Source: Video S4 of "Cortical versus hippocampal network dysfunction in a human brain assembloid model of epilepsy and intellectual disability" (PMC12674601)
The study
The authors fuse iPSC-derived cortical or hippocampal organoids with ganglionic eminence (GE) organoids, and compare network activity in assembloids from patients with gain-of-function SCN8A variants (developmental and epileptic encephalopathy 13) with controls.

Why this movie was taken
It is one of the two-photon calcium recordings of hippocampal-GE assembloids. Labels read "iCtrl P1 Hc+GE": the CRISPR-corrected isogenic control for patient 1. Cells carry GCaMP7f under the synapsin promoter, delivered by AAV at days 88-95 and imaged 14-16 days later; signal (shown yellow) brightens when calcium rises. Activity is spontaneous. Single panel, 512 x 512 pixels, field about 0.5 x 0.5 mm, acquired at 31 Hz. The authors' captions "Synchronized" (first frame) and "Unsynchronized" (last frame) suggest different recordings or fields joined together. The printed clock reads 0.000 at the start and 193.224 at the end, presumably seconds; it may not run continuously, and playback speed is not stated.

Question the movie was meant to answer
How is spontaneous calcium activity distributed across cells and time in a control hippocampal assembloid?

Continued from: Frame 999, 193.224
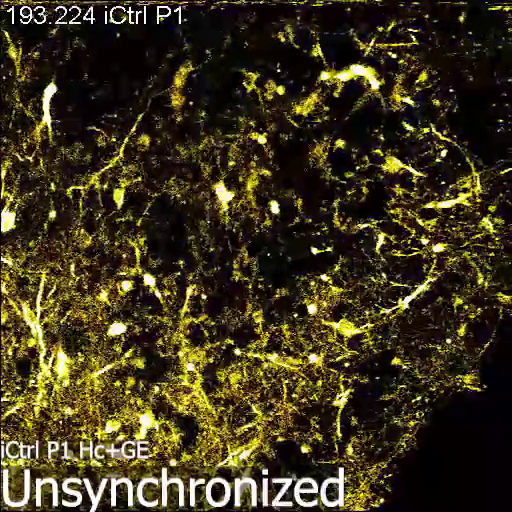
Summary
The assembloid couples mainly glutamatergic hippocampal neurons with GE-derived interneurons, and GCaMP7f reports the calcium that enters when neurons fire. In the first field, the network was mostly quiet until about 50 s, when many somata, neurites and the neuropil brightened together, almost all of the rise coming within 0.8 s. The circuit repeated this shared burst at about 69 and 170 s, after intervals of roughly 19 and 101 s, and there were no others. Each burst peaked within about two seconds, stayed above half height for 3.1-3.7 s, and left a tail of about ten seconds, longer in some somata. Several of the same cells joined each burst, while many packed somata near the tissue edge changed little. Between bursts, one soma beside the second neuron fired alone at about 47, 103, 126 and 160 s. Recurrent excitation probably ignited the bursts; synaptic depression, potassium currents and GABAergic inhibition could end them, but none was measured. In immature neurons GABA can still be depolarising [PMC9221351], so its role here is uncertain.

In the second field, a separate recording, individual cells and processes brightened repeatedly at different times over 193 s, without a shared burst. A few cells switched to lasting saturation, and one dim soma lost its signal, so some calcium there may reflect poor health rather than firing.

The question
The movie answers the question partly. Control neurons distribute spontaneous calcium activity in two ways: brief, irregular bursts shared by a subset of cells, and scattered firing by individual cells. The views just before and after each onset (49.7 to 50.4, 68.3 to 69.1 and 169.2 to 169.9 s) show the shared bursts most clearly; about four in five responsive sites began together. In the second field, views at 25-49, 78-98 and 154-193 s show staggered activity, with coincidence about as expected by chance. The two modes can coexist, since one cell in the bursting field also fired alone. Slow focal drift changes the brightness of some cells in both fields, but not with the fast rise and decay of these transients. Two fields cannot show how common each state is, saturation prevents comparison of burst size, and no patient tissue or identified interneuron is shown.

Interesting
1. The bursts form a close pair followed by about 101 s of silence, and the burst after only 19 s was the shorter, 3.1 s at half height against 3.7 s for the other two. Partial recovery could shorten it, but would probably not set the long gap; slow adaptation, suggested for burst series in cortical cultures [PMC3795681], or chance ignition might. The intervals are certain, the effect of rest rests on three events, and the cause is unknown. Hour-long recordings, with GABA-A or potassium-channel blockers, would test it.

2. Burst participation is selective: spindle-shaped and elongated neurons join, while many packed edge somata barely change. The silent cells could be immature, weakly connected or inhibited. I am moderately sure, since a dim indicator could hide responses. Patch recording or glutamate uncaging, then staining the same cells for maturity and interneuron markers, would separate these.

3. Fine processes lose calcium before many somata: they stay above half height for about 3-4 s, against about 5-6 s in most measured somata and 10-12 s in one. Faster clearance from thin neurites could explain this, or continued somatic spiking. The order is fairly certain, though saturation exaggerates it. Unsaturated imaging with simultaneous patch recording, then blocking mitochondrial calcium exchange, would test both.

